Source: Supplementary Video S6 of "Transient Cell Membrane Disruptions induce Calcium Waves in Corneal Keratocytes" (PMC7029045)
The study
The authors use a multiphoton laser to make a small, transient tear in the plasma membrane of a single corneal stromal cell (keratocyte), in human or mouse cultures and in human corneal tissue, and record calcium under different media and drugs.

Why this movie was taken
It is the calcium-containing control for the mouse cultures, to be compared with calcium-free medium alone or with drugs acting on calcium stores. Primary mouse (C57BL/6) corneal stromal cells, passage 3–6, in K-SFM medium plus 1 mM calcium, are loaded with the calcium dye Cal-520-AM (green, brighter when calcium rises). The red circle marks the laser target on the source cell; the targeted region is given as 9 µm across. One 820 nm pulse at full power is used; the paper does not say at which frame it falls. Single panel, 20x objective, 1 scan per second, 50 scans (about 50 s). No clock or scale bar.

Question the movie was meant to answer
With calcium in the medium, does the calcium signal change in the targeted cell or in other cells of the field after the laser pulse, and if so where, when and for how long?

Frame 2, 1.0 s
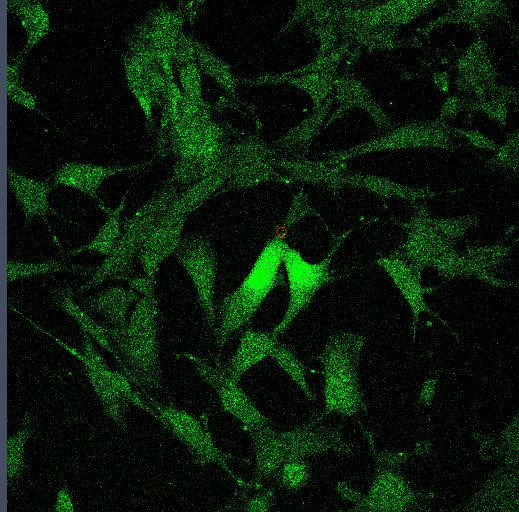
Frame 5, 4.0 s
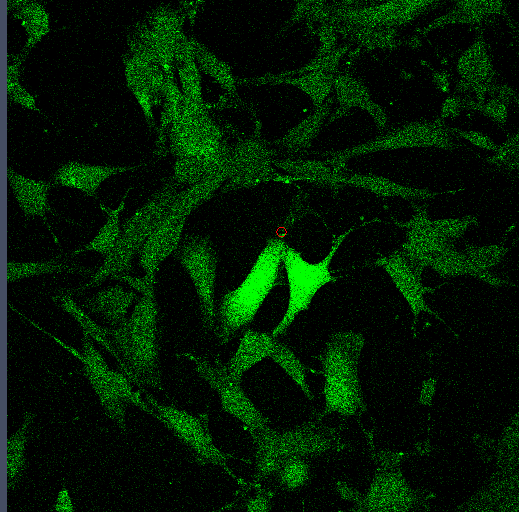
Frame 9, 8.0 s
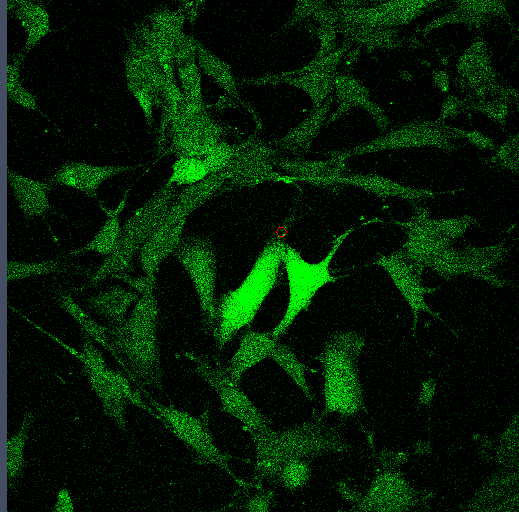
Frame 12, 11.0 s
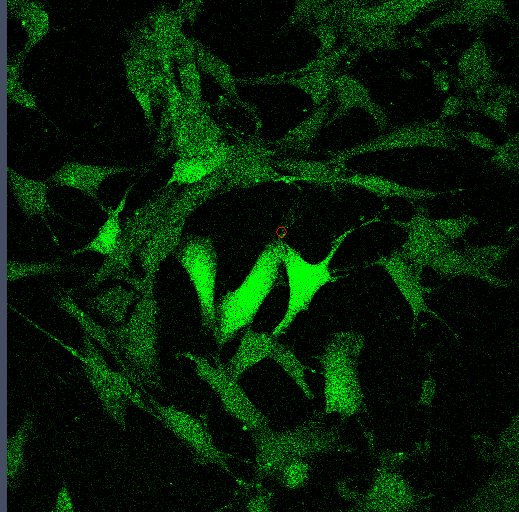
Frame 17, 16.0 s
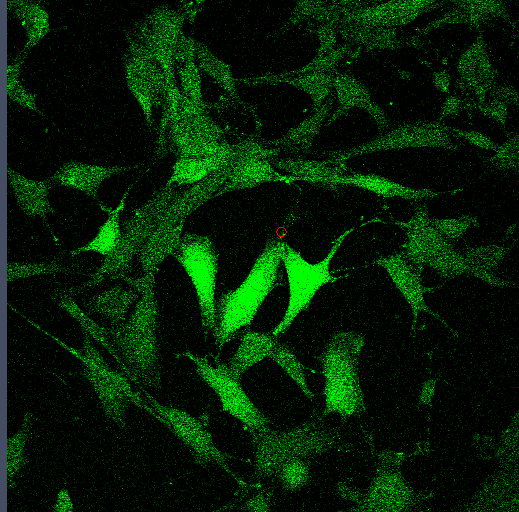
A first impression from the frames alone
The non-targeted branched neighbour responds in the first scan and outlasts the wounded cell. Seen: the branched neighbour brightens in the same 1 s scan as the targeted cell, strongest toward the wound. It stays near the display limit beyond 40 s, while the targeted cell has nearly returned to resting brightness. A cell that only received a relayed signal would be expected to rise later and usually recover no more slowly than the source. Inference: it may have been torn too, it may have strong store-operated entry, or dye loss from the targeted cell may make the source look falsely short-lived. The paired time courses therefore may not mean source versus bystander.

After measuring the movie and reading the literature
Laser on one cell lights two at once
After one laser pulse where several mouse corneal cells meet, a neighbouring cell lit up with calcium in the same one-second scan as the presumed target and stayed bright after the target had mostly recovered; whether that neighbour was itself injured was not tested.

What cannot be tested comes first: no dye that enters only torn cells was present, so these movies cannot show whether the branched neighbour was injured. Scanning once per second also cannot order the two onsets.

The observation itself holds, for one pair of cells. Between frames 1 and 2 the targeted elongated cell rises from 80 to 173 and the branched neighbour from 57 to 159; in both, the wound end is near plateau while the far end lags. The targeted cell is below half its rise by frame 35 and keeps 16%; the branched cell keeps 88%. Clipping hides the peaks, not the late difference.

The interpretation is partly supported. It expects a relayed signal not to outlast its source. In 4 of 5 other movies a neighbour rises in the same scan and stays above half longer than the presumed source, but in 2 of those 4 (S21, S25) the source visibly loses dye, which shortens its trace. Only S1 and S26 repeat the contrast cleanly, and in none of the five does the neighbour stay near its peak to the end. Fig. 1a also shows a source dimming while neighbours are bright. In the main movie an untargeted left cell decays like the target and a distant lower-right cell is also prolonged. Long duration therefore does not mark a torn cell.

Dye loss is a weak explanation here: the targeted cell never falls below its starting brightness, though modest loss near the wound is possible. The branched cell does not empty as the S21 and S25 sources do. That argues against a large lasting tear, not against a small one.

The label "non-targeted" is the fragile part. The circle lies where the elongated tip and a thin process meet, with the branched corner about 15 pixels off. The process flashes in frame 2, fades and beads, which is consistent with local damage. Same-scan neighbours appear in the one 18α-GA and one apyrase field, not in the one calcium-free field. Geometry differs and drug action is unverified, so a fast relay (about 0.5) and direct disturbance (about 0.4) remain open.

The paper counts neighbours and curve areas; Fig. 3a shows this cell bright without a time course. Prolonged neighbour calcium and distinct first-ring responses are reported in other cells. This is a modest new instance of a known kind and a caution about cells touching the laser spot.

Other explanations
Probabilities with the best reading sum to 1; dye loss and clipping concern the source trace and are judged separately.
1. Small second tear or direct laser or pressure effect on the branched cell: about 0.4. For: roughly 15 px from the circle, first-scan response, persistence in the single 18α-GA and apyrase fields, only 1.4x in the calcium-free S7 adjacent cell (16 to 22, near noise). Against: cells that look torn empty quickly (S21 and S25 sources end at 0.49 and 0.43 of frame 1), the branched cell does not; the impermeant-dye test was not done. S7 has different geometry, so its absence is weak evidence.
2. The two bodies are one cell or joined by a bridge: about 0.1. For: they merge at the apex after the pulse. Against: separate outlines in frame 1 and different recovery.
Separately. Dye loss makes the source look short-lived: unlikely as the main cause here (about 0.15); the elongated cell ends at 1.33x frame 1 and decays like the untargeted left cell. Against me: its near end finishes at 1.07x while the field rose about 1.2x, so modest local loss is possible. Strong store-operated entry: a possible cause of slow recovery under any reading, untested. Clipping: rejected for the late contrast only.

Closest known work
Nearest opened: PMC7029045 (source). Same: neighbours responding to a single-cell wound and, visible in Fig. 1a, outlasting the source. Left as new: the first-scan response and 88% persistence of one touching neighbour, quantified in one field.
PMC5769656 (opened, passages): MDCK cells wounded by needle; purinergic calcium in neighbours, prolonged in calcium-free medium. Differs: cell, wound and calcium dependence.
PMC11023258 (opened, passages): same method in corneal epithelium, states that no other cells were wounded; plots source and ROI in live cornea.
PMC13738708 (preprint, opened, abstract only): first ring of endothelial neighbours has a distinct response blocked by carbenoxolone. Same: immediate neighbours differ from farther ones.
PMC8476025 (not opened, search abstract): damage zones around pulsed-laser wounds.
PMC7895973 (not opened, search abstract): calcium imaging of laser-wounded MCF7 cells.

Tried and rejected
Clipping as the whole explanation: rejected. Large dye loss in the elongated cell: not seen, though the same measurement finds it in S21 and S25. That relayed signals cannot outlast the source: not upheld, although S21 and S25 are confounded by dye loss. Against my reading: the S21 neighbour is back to 0.93 of frame 1 by the end, and S25 and S26 neighbours keep only 50% and 48%, so strong persistence did not repeat. A uniform gain jump at frame 2: not uniform, cause left open. Several seeds in a check fell on background and were ignored; edge distances in a check may merge touching cells and were not relied on. A second-tear test could not be run.

